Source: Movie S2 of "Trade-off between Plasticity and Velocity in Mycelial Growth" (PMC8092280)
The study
The authors culture filamentous fungi in PDMS microfluidic devices with channels 1 µm wide and 50 or 100 µm long, narrower than the hyphae, and film hyphal tip growth to ask how cell polarity and growth rate relate when space is confined. Spores are inoculated at a central inlet; minimal medium is pumped in at 0.8 µl per hour.

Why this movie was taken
It is the test of Aspergillus oryzae, a food-fermentation mould, one of several species compared. The strain carries histone H2B fused to GFP, so nuclei are green; device and cells appear in grey transmitted light (DIC). The narrow channel runs horizontally. Stage at 30°C. The caption gives one image every 20 min, 14 h in total, scale bar 50 µm. The first and last frames differ in field, scale and time label ("0000" and "14:20"), and 71 frames do not fit one 14 h series at 20 min, so the file may join two clips; this is unsure, and the first frame shows no green.

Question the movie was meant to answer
How do A. oryzae hyphae behave when they meet a channel narrower than themselves?

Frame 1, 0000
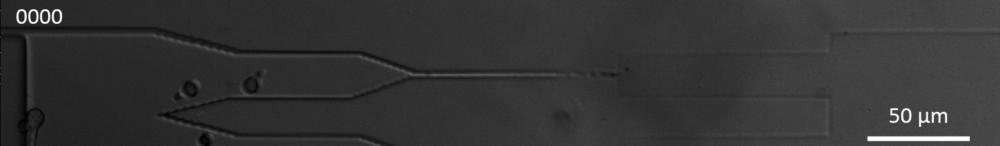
Aspergillus oryzae grows as hyphae, multinucleate tubes that lengthen only at the tip. In filamentous fungi generally, microtubules and actin carry secretory vesicles to the apex, where they deliver membrane and wall-building enzymes, while turgor stretches the newly made, still pliable wall. Polarity is the upkeep of that single delivery site, and faster growth demands a larger vesicle supply. The experiment asks whether a tip can keep that focus when squeezed into a 1 µm channel, narrower than the hypha, and whether it recovers its shape on leaving. H2B-GFP marks chromatin, so it could also show whether nuclei follow the tip through.

At this point the fungus is at or near germination, and no hypha has reached the constriction. A few rounded cells, about 7 to 9 µm across and probably swollen conidia, lie in the inlet chamber; small projections on some may be emerging germ tubes or attached particles. One of two cells at the inlet-side wall seems to continue into a straight extension that runs along the wall and out of the field, either a germ tube whose tip cannot be seen or the wall edge itself. The channel ahead, about 100 µm long, contains no recognisable hypha; the mottling near its exit is more likely trapped material or fluid than a cell. No nuclear signal is visible, so nuclei cannot yet be followed.

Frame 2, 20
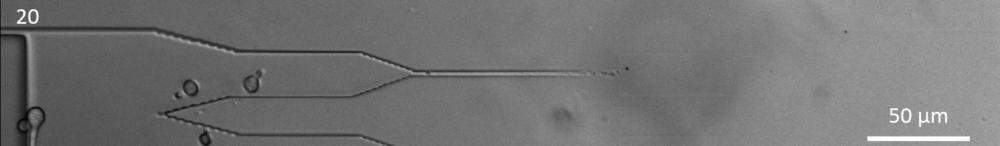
The fungus has not visibly grown in these 20 minutes (taking the clock as minutes). The rounded cells look the same size, and the small projections are not measurably longer. The extension at the inlet-side wall leaves the field, so growth at its tip could not be seen. That fits conidia in or just entering the swelling phase, when they take up water, resume metabolism and add wall all around before a polarity site dominates. In *Aspergillus* generally this takes hours, and a young germ tube lengthens far more slowly than a mature hypha, so slow extension could be missed here.

The cells also stay in place despite the pumped medium, so they are probably stuck to the surface or sheltered from flow. The small bodies beside two of them keep their positions too, which leaves germ tube, attached spore or debris all open. The overall brightening comes from imaging, not from H2B-GFP; no nuclei are distinguishable, and no hypha has entered the channel.

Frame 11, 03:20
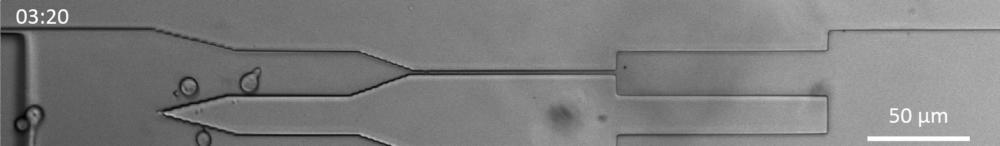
Over three hours the conidia in the inlet chamber grow mainly by swelling in all directions. The free cell farther from the constriction widens steadily from about 7 µm at 40 min to 8.8 µm, close to a doubling of volume, and the rounder of the two cells at the inlet wall also gains about half a micrometre. The wall cell that bears an extension stays near 8.7 µm, so focus alone does not explain the gain. Water uptake and wall addition around the whole cell fit this. In *A. oryzae* conidia generally, swelling comes before the germ tube, and spores differ in their timing [PMC9363317].

The cell nearer the constriction looks most advanced: its outline now tapers smoothly into the projection, a pear shape already hinted at by 40 min. A germ tube base, with growth beginning to concentrate at one site, is the likeliest reading, but the projection has barely lengthened, so an attached body is not excluded. The small body beside its neighbour stays separate and unchanged, favouring debris there. The extension at the inlet wall still runs out of the field, so its progress cannot be judged.

No hypha occupies the narrow channel, and no nuclear signal is visible. The earlier mottling near its exit has cleared as the outlet chamber became visible, favouring fluid or contrast changes over trapped material.

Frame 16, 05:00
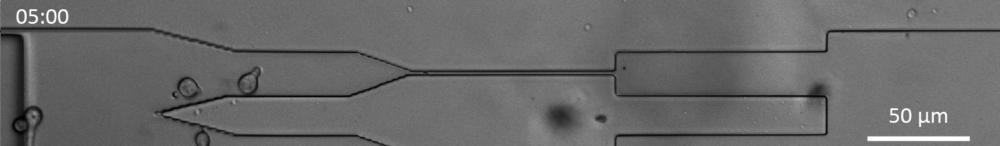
The conidium farther from the constriction may now be breaking symmetry, switching from swelling all around to growth at one site. It stays round until 04:40, then at 05:00 its outline bulges slightly on the side facing the constriction, away from the small detached body. In fungi generally, this switch follows clustering of active Cdc42, which directs actin and secretory vesicles to one cortical patch where the wall yields to turgor. A shift in focus at 04:40 also altered the cell outlines, and the bulge appears only once, so this is a candidate germ tube site rather than a confirmed one.

The pear-shaped neighbour has not measurably lengthened its projection in 100 minutes. That weakens my earlier germ tube reading: growth there is either very slow or stalled, or the projection is an attached body. The cells at the inlet wall are also unchanged, no hypha has reached the channel, and no H2B-GFP signal is visible.

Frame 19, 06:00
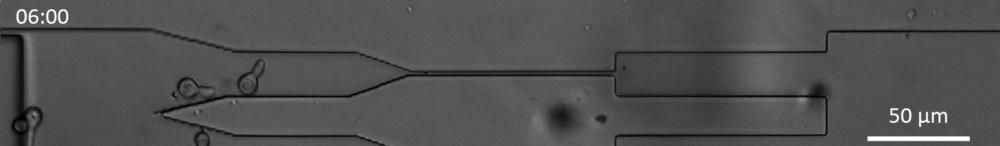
Both free conidia have now established polarised growth. The one farther from the constriction turns its 05:00 bulge into a clear germ tube by 05:20, and by 06:00 the tube is roughly 6 to 8 µm long. Its neighbour's projection also lengthens, by about 4 µm over the hour, with a smooth, tapering base; this corrects my doubt at 05:00, because an attached body would not extend this way.

The round cell bodies hardly widen while the tubes advance, so new surface is probably being delivered mainly to the tips. Extension is only around 0.1 µm per minute, plausible for young tubes still building up their cytoplasm and vesicle supply.

The farther tube points roughly along the chamber, while its neighbour's heads obliquely toward the opposite wall, so nothing yet suggests that the constriction guides them. Cells at the inlet wall show no clear growth, the channel remains unentered, and no H2B-GFP signal is visible.

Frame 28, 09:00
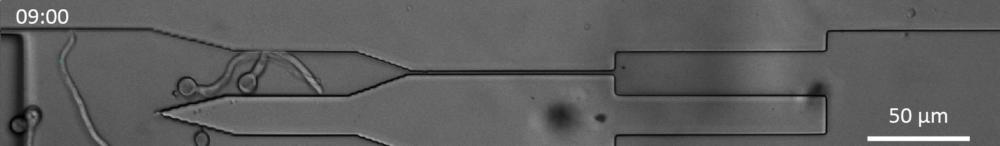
Both germ tubes have become young hyphae, and the chamber walls redirect their tips without stopping polarised growth. The conidium nearer the constriction sends its tube into the opposite wall by 06:40; the tip then turns along the wall, curves off it, and by 09:00 nears the far wall just before the funnel. Its neighbour's tube bends to the same wall by about 07:20 and appears to run alongside. Such steering could come from mechanical contact shifting the delivery site, though stiffness of the tube may also contribute.

The leading tip now advances roughly 0.25 µm per minute. A hypha from outside the field arrives by 07:40 and is faster, about 0.7 µm per minute until 08:40, consistent with a larger cytoplasm supplying vesicles; it slows near the wall. Germination is not synchronous: the rounder cell at the inlet wall is still only swelling, from about 7.7 to 8.7 µm since 06:00.

Within the outside hypha, a faint spot about 15 µm behind the tip at 09:00 may be the first H2B-GFP nucleus, but it is close to noise. The narrow channel remains unentered.

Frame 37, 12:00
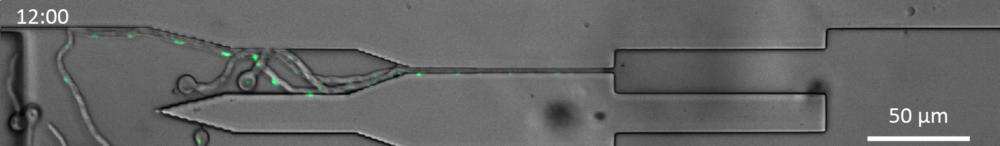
One hypha from the two conidia has entered the 1 µm channel and grown almost its full length, so squeezing has not abolished tip polarity. By 10:00 the converging walls have guided both conidial hyphae to the mouth; by 10:20 one tip is about 5 µm inside, though which is unclear because they overlap. Its front, a sharp contrast boundary, advances about 0.7 µm per minute just after entry and speeds up to about 1.0, leaving some 5 µm to go at 12:00. Extension therefore continues without stalling. Vesicle supply and turgor are evidently sufficient for a narrowed apex; a smaller cross-section may mean less surface to build per unit length. Shape and rate after exit remain untested.

Nuclei are now convincing, which supports the 09:00 spot. One sits at the channel entrance at 12:00, with faint, elongated H2B-GFP signals farther in, probably nuclei deformed as cytoplasm carries or motors pull them forward.

The outside hypha turns along the wall, bringing nuclei roughly 15 to 24 µm apart, curves off across the chamber by 11:20 and joins the two conidial hyphae on the opposite funnel side by 12:00. After its long swelling to about 9.6 µm, the round inlet-wall cell has also sent out a tube.

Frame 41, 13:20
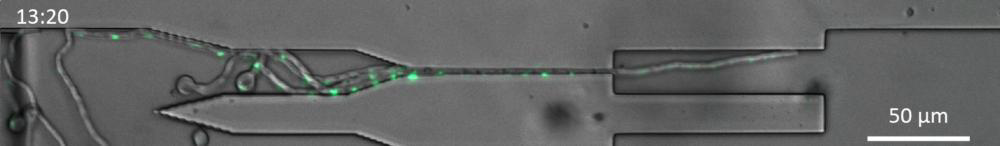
The emerging hypha keeps one focused growth site after leaving the 1 µm channel, answering the question left at 12:00. It has come out by 12:20 and stays a single slender tube, with no swelling or branching at the exit. It is wider than the channel, roughly 3 µm, so turgor can again expand the apical wall to a broader tube while vesicle delivery stays centred.

Its tip lengthens steadily, about 1.2 µm per minute from 12:20 to 13:20, so release causes neither a pause nor a burst. The course wavers slightly and drifts toward the side wall.

Nuclei get through too: an elongated H2B-GFP signal lies about 34 µm beyond the exit at 13:00, roughly 32 µm behind the tip, with fainter signal there later.

From 12:40, nuclei crowd the funnel at roughly 5 to 10 µm spacing, and a bright cluster sits at the mouth. The outside hypha's arrival probably contributes; nuclear division or slowed passage could too. Whether a second hypha has entered remains unclear.

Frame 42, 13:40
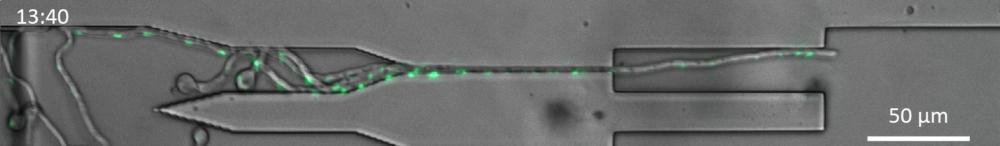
The emerged hypha keeps a single growing apex after meeting the side wall of the outlet chamber. Its tip, almost touching that wall at 13:20, runs along it, passes the corner and pushes into the open outlet space. It gains about 19 µm in 20 minutes, or roughly 1 µm per minute. That is close to the pace since exit, so contact costs little speed. The hypha stays unbranched and even in width, and it continues nearly straight beyond the corner, so its apex does not need the wall to hold direction.

Nuclei now clearly supply the new growth. Two compact H2B-GFP signals lie about 14 to 19 µm behind the tip, with fainter ones nearer the exit, leaving the apex free of visible nuclei. They may be nuclei that regained a fuller shape after squeezing through, though better focus could also sharpen them. At the mouth, the bright cluster has spread about 10 µm into the channel, and a signal farther in lies about 15 µm ahead of the one seen before. This favours continued transit over a blockage, though individual nuclei cannot be matched across 20 minutes.

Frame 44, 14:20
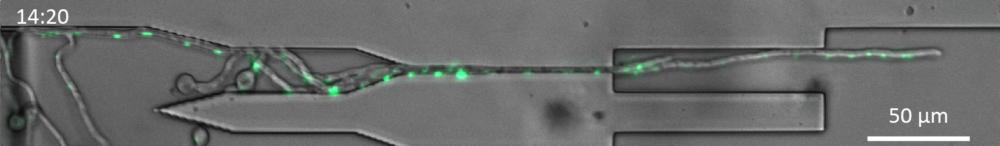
A second apex appears beyond the 1 µm channel while the first keeps growing. The new tube shows as a stub beside the first hypha about 12 µm past the exit at 14:00 and reaches about 28 µm by 14:20, roughly 0.8 µm per minute. H2B-GFP signal sits at the exit just behind it at 14:00 and fills its base by 14:20. It is most likely a second hypha that shared the channel, which would settle the doubt I left at 13:20, though a branch formed at the exit is not excluded.

The leading hypha stays single and slender in open space, extending about 1.2 and then 1.4 µm per minute, so its vesicle supply holds after confinement. Its foremost nuclei stay about 17 µm behind the tip, meaning they keep pace with growth; they now form a row of several, through spreading, arrival or division.

In the channel, the bright nuclear cluster creeps forward only about 0.35 µm per minute. Transit continues there but lags both tips, perhaps because clumped nuclei squeeze slowly or belong to a still slower hypha, such as the one that came from outside. Another cluster forms at the funnel bend.

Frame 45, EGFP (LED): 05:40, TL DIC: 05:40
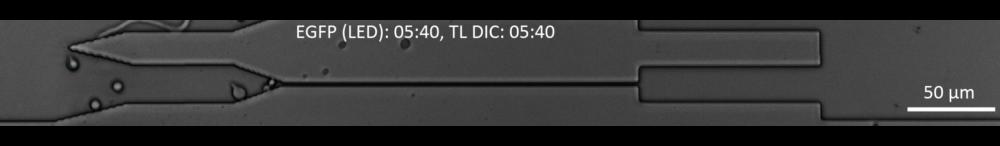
The fungus has not regressed: the movie now joins a second clip at its own 05:40, with different conidia facing a different constriction. This channel measures about 200 µm by its scale bar, roughly twice the first, so it could test whether a hypha sustains polarised growth through a longer squeeze.

Here germination is just beginning and looks uneven. The conidium in the funnel, about 8 µm across, and the one beside the divider's point are drop-shaped, each tapering on one side as if growth has begun to concentrate at a single site. Two others nearby still look round. The first clip's free conidia had short germ tubes at about this time, so the stage is broadly similar, though a single frame cannot show extension.

A neighbouring chamber already holds slender, curved hyphae, which fits asynchronous germination or earlier arrival from elsewhere. Small bodies sit at the channel mouth, probably ungerminated spores or debris. No hypha is recognisable inside, and no H2B-GFP signal is visible.

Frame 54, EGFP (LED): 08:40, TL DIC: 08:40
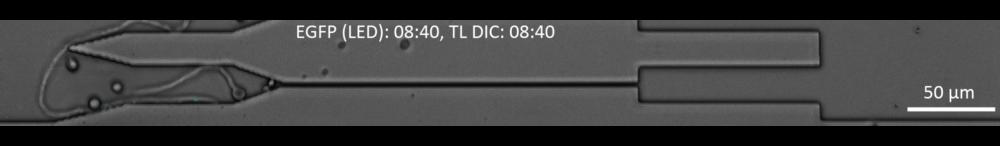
Germination in the funnel is now confirmed, and wall contact steers the young tube away from the constriction. The tube reaches the opposite wall by 06:40, turns toward the inlet and later curves off into the chamber, so nothing yet attracts this tip to the channel. It accelerates from about 0.2 to nearly 0.6 µm per minute, as expected if a growing cytoplasm supplies more vesicles.

A mature hypha from the neighbouring chamber rounds the divider at about 0.7 µm per minute and meets the far wall soon after 07:00. It does not visibly stall there: it turns, still advancing at roughly 0.9 µm per minute, and then follows that wall toward the funnel at about 1.1. Its shaft bows outward by 07:20, probably because turgor-driven growth presses the tip against the wall. Faint spots along it at 07:00 and 08:40 are probably H2B-GFP nuclei.

The drop-shaped conidium at the divider has not lengthened, which weakens my earlier reading of polarised growth there. The two round conidia also remain tubeless, but they differ: the one against the wall slowly swells, from about 6.4 to 7.2 µm, while the other stays near 6.2. No hypha has visibly entered the channel.

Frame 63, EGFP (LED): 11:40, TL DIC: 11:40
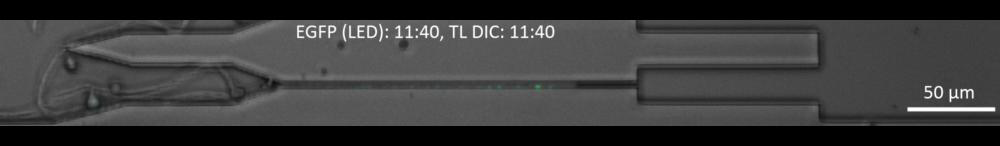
A mature hypha now fills most of the long 1 µm channel and keeps a single growing apex there. It is most likely the one that followed the inlet wall. It enters around 09:20, past the small bodies at the mouth, and by 09:40 its front, a sharp contrast boundary, is already about 26 µm inside. By 11:40 it has covered about 170 of roughly 205 µm.

Extension runs at about 1.2 to 1.4 µm per minute until 11:00, at least matching the pace before entry, then averages about 1.1. That mild slowing could reflect longer vesicle transport or friction, but nothing suggests a stall. Exit remains untested.

H2B-GFP nuclei advance with the tip in single file, about 10 to 15 µm apart at 11:00, the foremost staying some 12 to 18 µm behind the apex. This probably reflects cytoplasmic flow plus motor transport. They lie closer together by 11:20 and look fainter at 11:40, with one bright spot about 22 µm back; defocus, bunching or division could contribute.

In the inlet chamber, the conidium against the wall ends its long swelling at about 8.7 µm and breaks symmetry: it bulges by 11:20 and bears a short germ tube by 11:40, some six hours after the one in the funnel. Its round neighbour neither swells nor germinates.

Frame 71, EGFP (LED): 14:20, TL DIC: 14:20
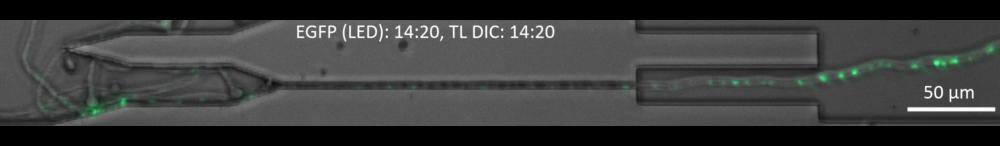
The hypha leaves the roughly 200 µm channel with its polarity intact, so a longer squeeze does not break the focus of tip growth. The tip advances about 1.4 µm per minute just before exit, emerges between 12:00 and 12:20, and then extends at about 1.5 to 1.8 until 14:00, leaving the field by 14:20. The slowing I noted at 11:40 was therefore brief and shows no lasting transport limit. The tube widens to roughly 4 to 5 µm without branching, and turgor probably expands the freed apical wall while vesicle delivery stays centred.

Nuclei follow in a file, the foremost about 13 to 20 µm behind the apex. Their sharp return by 12:00 favours defocus as the cause of the earlier fading. They also leave the channel: about 17 H2B-GFP signals are distinguishable there at 12:00 but only 4 to 8 from 13:00, while the emerged tube goes from none to about 17 by 13:40. Signals are small in the channel, larger and clumped after exit at 13:00, then spaced along the tube, consistent with chromatin regaining shape and nuclei redistributing. The beaded contrast left in the channel may be vacuoles.

In the inlet, the wall-side conidium's tube crosses to the divider by about 13:00 and turns along it. Another mature hypha crosses the chamber, meets the funnel-side wall by 13:20 and follows it toward the channel; nuclei brighten along its leading part, partly where it overlaps other hyphae.

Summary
*Aspergillus oryzae* builds its hyphae at the tip. In fungi generally, vesicles bring wall and membrane material to one apical site, and turgor expands it. In the first clip, a round conidium swelled from about 7 to 9.3 µm before it broke symmetry at 05:00, and both free conidia had clear germ tubes by 06:00. Tubes met chamber walls, turned and kept growing. One tip entered the roughly 100 µm channel by 10:20, sped up from about 0.7 to 1.0 µm per minute inside it, emerged by 12:20 and continued as a single, wider tube at about 1 to 1.4 µm per minute. H2B-GFP nuclei followed, and a second apex appeared at the exit by 14:00.

The second clip restarts at 05:40, with a channel measuring roughly 200 µm by its scale bar. A mature hypha entered around 09:20, advanced mostly at 1.1 to 1.4 µm per minute, and emerged between 12:00 and 12:20. It then extended at about 1.5 to 1.8 µm per minute without branching. Its nuclei travelled in file behind the tip, left the channel and lined the emerged tube.

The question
Hyphae of *A. oryzae* enter the narrow channel, grow through it without a visible stall, and leave with one focused apex. They regain width beyond the exit, neither swelling nor branching in view, and nuclei pass through. In the companion movie of *Neurospora crassa*, by contrast, several hyphae balloon into rounded, nucleus-packed masses at the exit, so the device does reveal loss of polarity when it happens.

The movie answers this clearly for the leading hypha in each clip: entry by 10:20, near-complete passage at 12:00 and directed growth from 12:20 to 14:20 in the first; 09:40, 11:40 and 12:20 to 14:20 in the second. It answers only partly for the species, with two leading hyphae and one less certain follower. It shows polarity through tip shape, not vesicles or polarity proteins, so why growth tolerates confinement is untested.

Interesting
Nuclei keep a distance from the apex. The foremost usually stay about 12 to 20 µm behind the tip within and beyond the long channel, and about 14 to 17 µm behind it late in the first clip. Nuclear transport may be matched to extension; I am fairly sure of the pattern, not the mechanism. Faster imaging with dynein or microtubule disruption would test this.

Nuclei distribute unevenly around the constriction. They crowd the first funnel from 12:40, as a third hypha arrives there. In the long channel, visible nuclei fall from about 17 at 12:00 to 4 to 8 from 13:00 while the emerged tube gains about 17, and beaded contrast suggests vacuoles behind them. Forward movement of nuclei, with vacuoles filling the older segment, explains this best. Digestion of nuclei in vacuoles occurs in *A. oryzae*, but was seen in 2-day rather than 1-day cultures [PMC3004950]. Confidence is moderate, as overlapping hyphae and defocus contribute. Vacuole and nuclear-envelope markers, with photoconverted nuclei, would help.

A second hypha probably shares the occupied channel, its apex about 12 µm past the exit at 14:00 and 28 µm at 14:20 in the first clip. This would mean hyphae deform around each other under tighter confinement. Confidence is moderate, since a branch at the exit is possible; differently labelled strains and confocal sections would decide.

